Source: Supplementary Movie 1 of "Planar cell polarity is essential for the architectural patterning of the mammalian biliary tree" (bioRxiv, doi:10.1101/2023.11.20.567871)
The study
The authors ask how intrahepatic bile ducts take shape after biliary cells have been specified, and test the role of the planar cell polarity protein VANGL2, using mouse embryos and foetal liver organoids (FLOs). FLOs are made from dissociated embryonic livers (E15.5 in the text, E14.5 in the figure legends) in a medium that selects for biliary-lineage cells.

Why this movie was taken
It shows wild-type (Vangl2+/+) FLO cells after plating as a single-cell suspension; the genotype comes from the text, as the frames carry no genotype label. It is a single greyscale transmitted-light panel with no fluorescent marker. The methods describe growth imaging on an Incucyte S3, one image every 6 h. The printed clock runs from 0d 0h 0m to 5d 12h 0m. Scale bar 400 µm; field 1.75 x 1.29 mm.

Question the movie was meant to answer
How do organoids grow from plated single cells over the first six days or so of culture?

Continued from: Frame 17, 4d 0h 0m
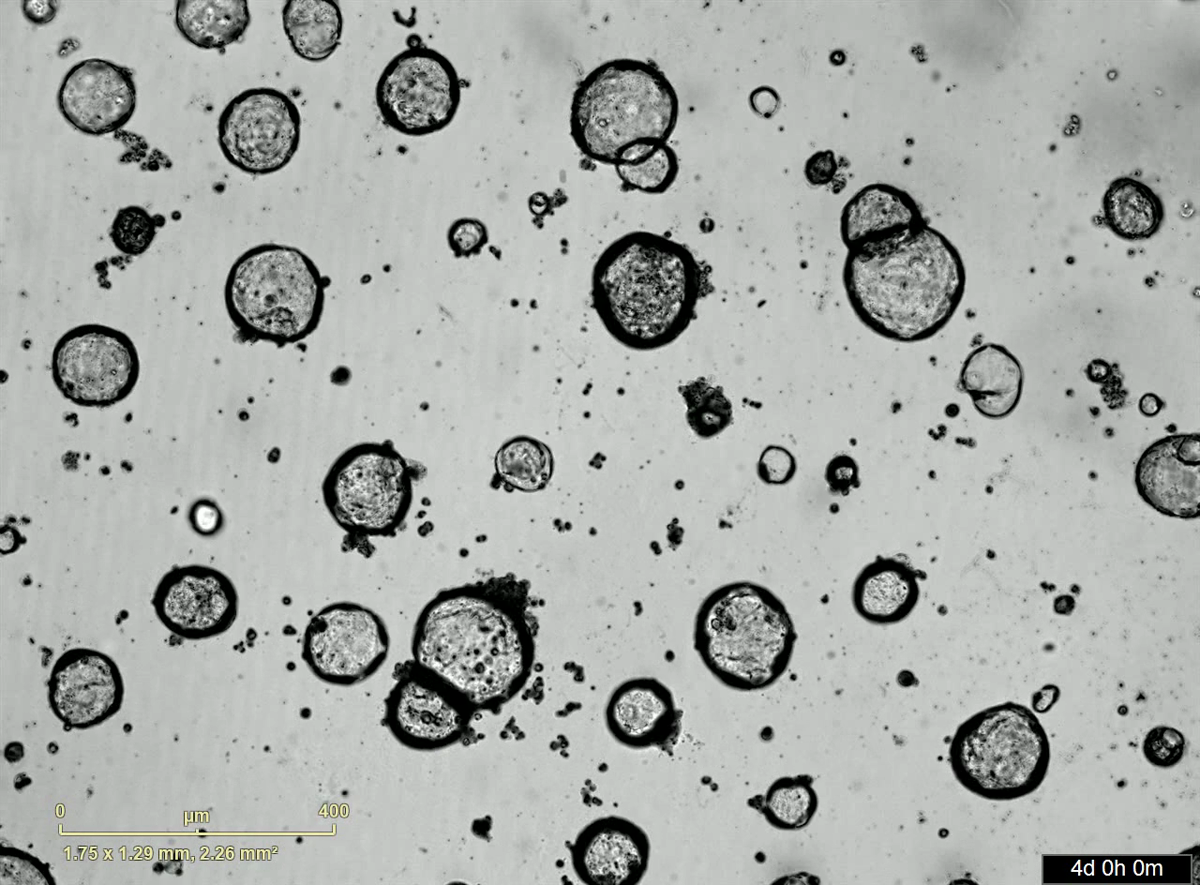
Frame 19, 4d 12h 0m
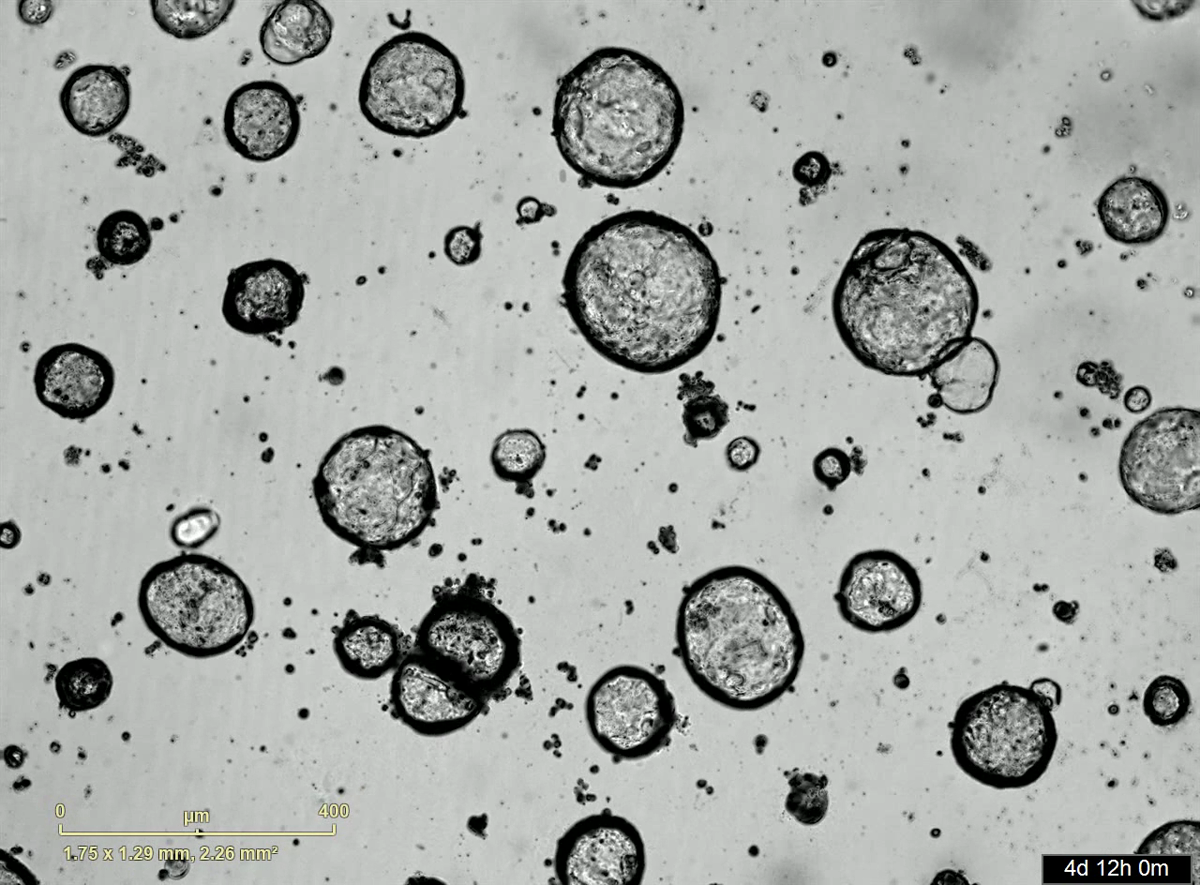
Refilling, venting and fusion continue, but the gains now build on a larger epithelium. The largest central cyst recovered in two steps, from about 160 to 190 to 230 µm, passing its earlier peak of 215 µm. Venting therefore did not lastingly damage its wall, and secretion into a resealed lumen is the likely driver.

The right-hand pair fused within 12 h into one sac of about 205 µm, keeping only an internal fold. The upper overlapping pair has likewise become one outline, so they were probably touching and fused, although the smaller cyst could be hidden by the larger. The lower pair left of centre kept its partition while its larger member swelled and then collapsed, so the two lumens probably remain sealed from each other.

The dark cyst at upper left has reopened slightly, to about 80 µm with a paler centre, so my suggestion that it was dying looks premature. A small cyst near the bottom instead became an irregular dark clump within six hours, probably dying.

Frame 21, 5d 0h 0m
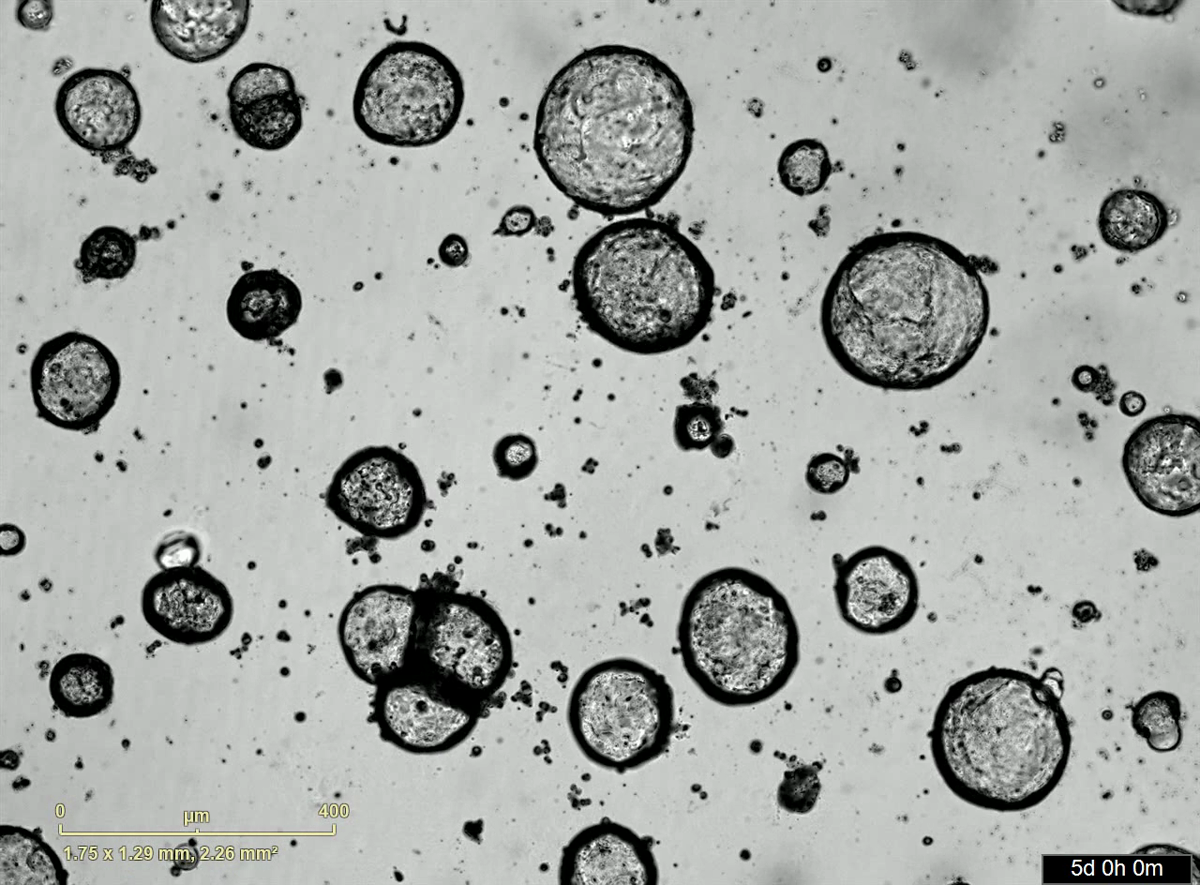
The epithelial sacs are again out of step: some keep filling while neighbours vent. The largest central cyst rose to about 240 µm, then fell to 200 µm in six hours, whereas the cyst just above it widened steadily from about 190 to 230 µm, and the one at lower right from 150 to 200 µm. This keeps favouring local wall leakage over a shared disturbance.

The fused right-hand sac absorbed the thin-walled cyst beside it within six hours, passing through a folded stage before reaching about 240 µm. The absorbed cyst would have added only about a tenth of its volume, so secretion probably supplied most of the gain.

A small cyst left of centre swelled to nearly 100 µm, its wall stretched thin on one side and cells massed on the other, then shrank to 65 µm. Thin stretches may be where walls fail.

At lower left a third cyst swelled against the pair, yet all three compartments remain separate. The dark upper-left cyst has stalled at about 80 µm.

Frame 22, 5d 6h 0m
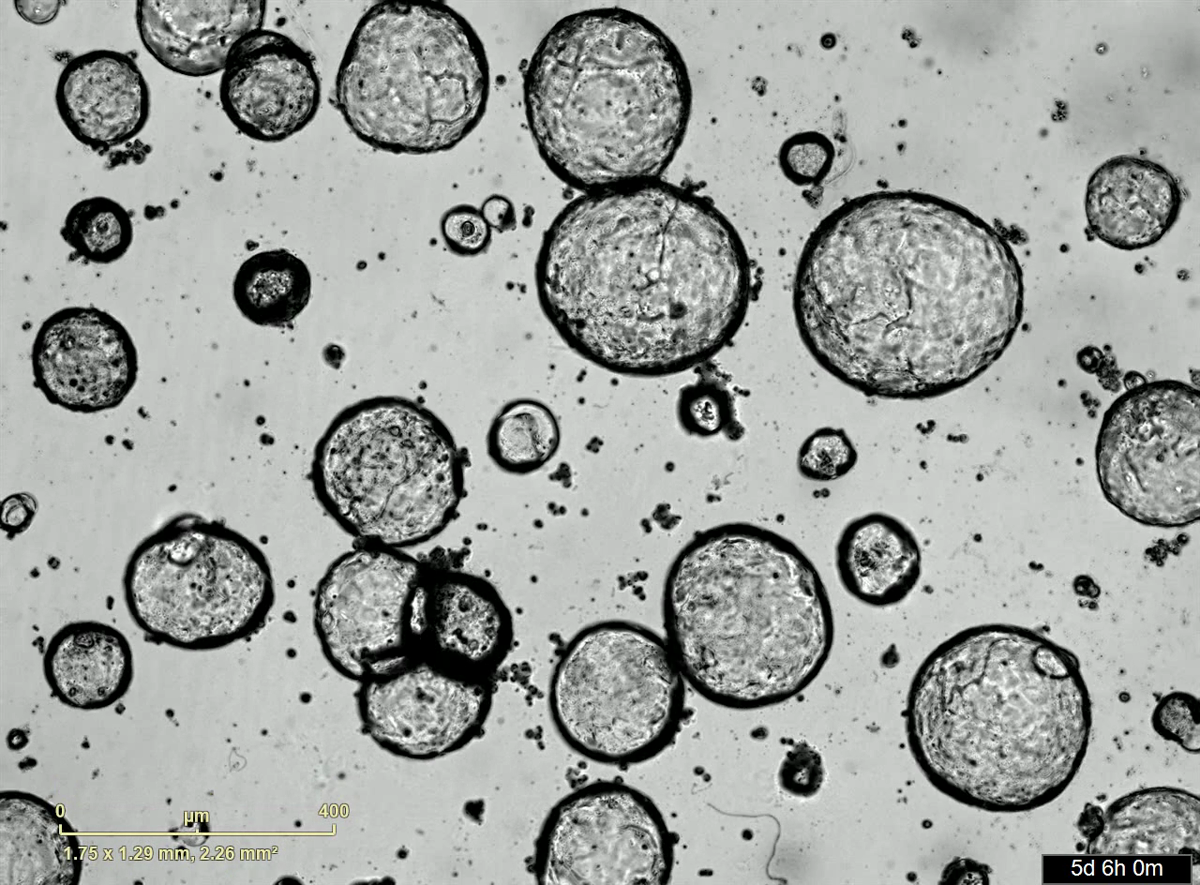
Most biliary cysts have swelled together in this interval, unlike their earlier out-of-step filling. Of 17 cysts that could be followed alone, 15 gained clearly and none shrank, with a median rise in volume of about 2.2-fold. The largest central cyst rose from about 200 to 295 µm, the right-hand sac from 240 to 315, the lower-right cyst from 200 to 265, and a small central one from 60 to 105. Such synchrony points to a shared stimulus to fluid entry, perhaps a medium change that lowered osmolarity or boosted secretion; new fibres in view would fit fresh handling, but I cannot confirm it. My earlier case against a shared influence therefore holds for venting, not for filling.

The central cyst's outline more than doubled in area in six hours, too fast for division alone, so its wall was probably mostly unfolding and stretching; its rim is thinner.

Response was not universal: the right member of the lower-left trio contracted, leaving a pale gap beside its neighbour, so their lumens are still separate. Swelling also pressed new pairs into contact, without visible fusion.

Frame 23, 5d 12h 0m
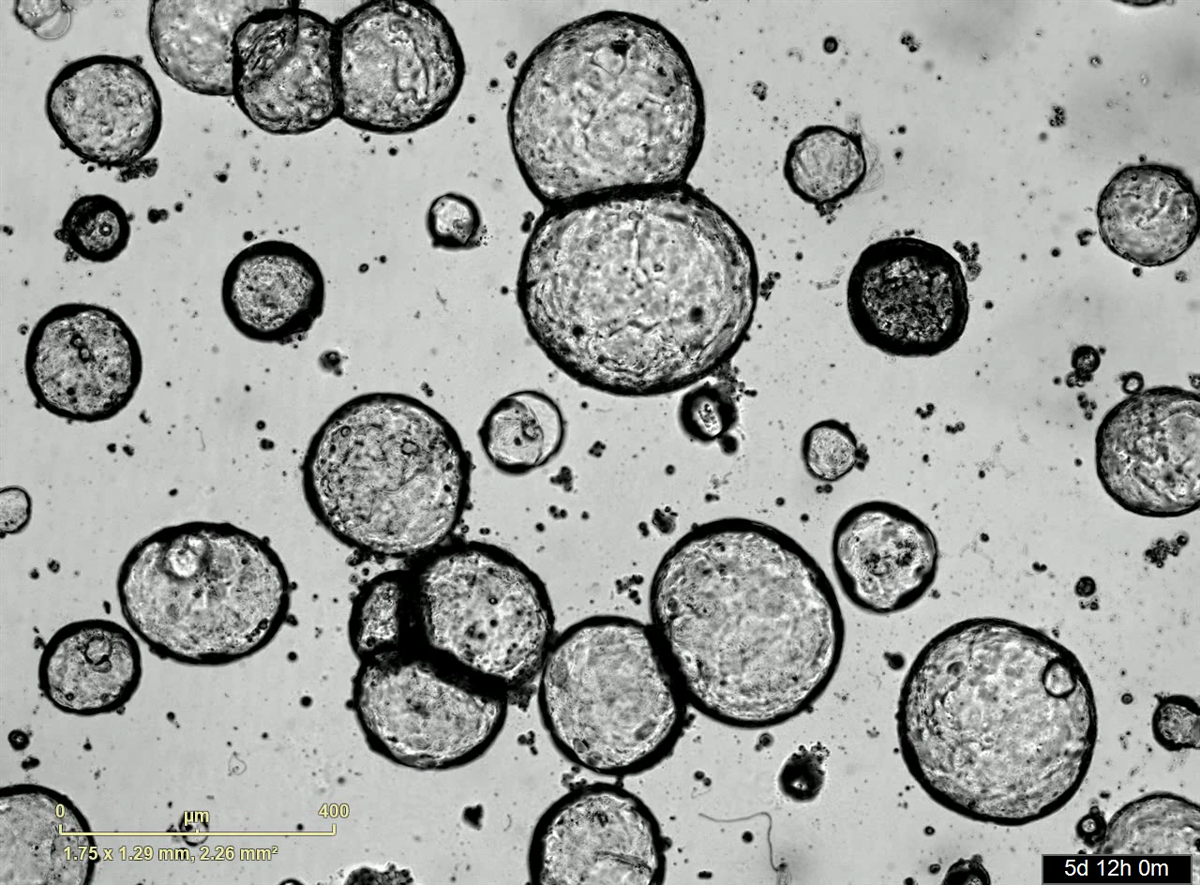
Fluid entry still drives most biliary cysts, but the shared swelling is slowing, as a fading stimulus or rising wall tension would predict. The largest central cyst gained only about 30 µm, reaching roughly 325 µm, after gaining 95 µm in the previous interval, while the lower-right cyst rose from about 265 to 285 µm.

The fused right-hand sac vented instead, dropping from about 315 to 175 µm and losing over 80% of its volume. It remains a rounded body with a thick, dark rim and crowded interior, suggesting its wall recoiled and folded rather than broke apart; whether it reseals cannot be seen.

In the lower-left trio, the collapsed right member refilled to about 200 µm as the left one shrank, so the compartments still behave independently. The two large upper-central cysts flattened along a broad contact with their partition intact.

After five and a half days, growth reflects repeated filling and fusion on an expanding epithelium; cell division is probable but never directly visible.

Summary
Foetal liver biliary cells build hollow epithelial cysts, which probably enlarge as secreted ions draw water into a sealed lumen. At 0 h the cells were mostly separate and about 15 µm across. By 6 h many had clustered, and more had settled into view. The first clear cyst appeared by about 12 h, and cysts were common by 1d 18h, often within clusters and occasionally from an isolated body. From then on, cysts filled, vented and refilled, often to a larger size, while touching neighbours fused after the partition between them disappeared. The largest central cyst reached about 215 µm at 3d 18h, dropped to 165 µm at 4d 0h, then recovered to 230 µm by 4d 12h. Between 5d 0h and 5d 6h, 15 of 17 cysts that could be followed swelled together, by a median of about 2.2-fold in volume, and the largest ended near 325 µm. Larger sizes after many refills suggest a wall expanding by division, stretching and fusion, in proportions the movie cannot separate. Many single cells never visibly grew.

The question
The movie answers this partly. It shows clearly that organoids grow by clustering or isolated founding, lumen opening (12 h to 1d 18h), then repeated filling and fusion (2d 6h onward) into sacs of up to about 325 µm. Growth is neither steady nor simply clonal: clumps were present at 0 h, and the right-hand pair separate at 3d 18h was one sac by 4d 12h. What remains unresolved is how much of the growth is cell division, because individual cells, polarity and secretion are unmarked. Six-hour sampling also misses the moments of venting and fusion. One wild-type field cannot show what VANGL2 contributes.

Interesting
First, venting was often followed by refilling beyond the previous peak (3d 0h to 4d 12h). Walls may leak under pressure, reseal and perhaps grow in response to stretch. I am confident of the volume cycles, but not of their cause. Minute-scale imaging with luminal dextran and a junction reporter, with CFTR blocked or secretion stimulated, plus EdU labelling after venting, would test this.

Second, touching cysts fused after widely varying delays, while some partitions persisted even through the large swelling at 5d 6h. In kidney (MDCK) and pancreatic cysts, rising pressure drives separate lumens inside one organoid to fuse (PMC12238380). Between two cysts, clearing basal matrix may be an extra, slow step, and ducts might join similarly in the embryo, though that is a guess. I am fairly sure fusion occurs. Mixing two fluorescent lines and staining laminin and ZO-1 at contacts would test it.

Third, the near-synchronous swelling between 5d 0h and 5d 6h suggests a shared stimulus, possibly a medium change. Human gallbladder organoids swell when cAMP is raised with forskolin (PMC9171199), so a common secretory signal is plausible. The synchrony is clear, but the cause is speculative. Feeding records, and controlled medium changes varying osmolarity or cAMP agonists, would distinguish the possibilities.

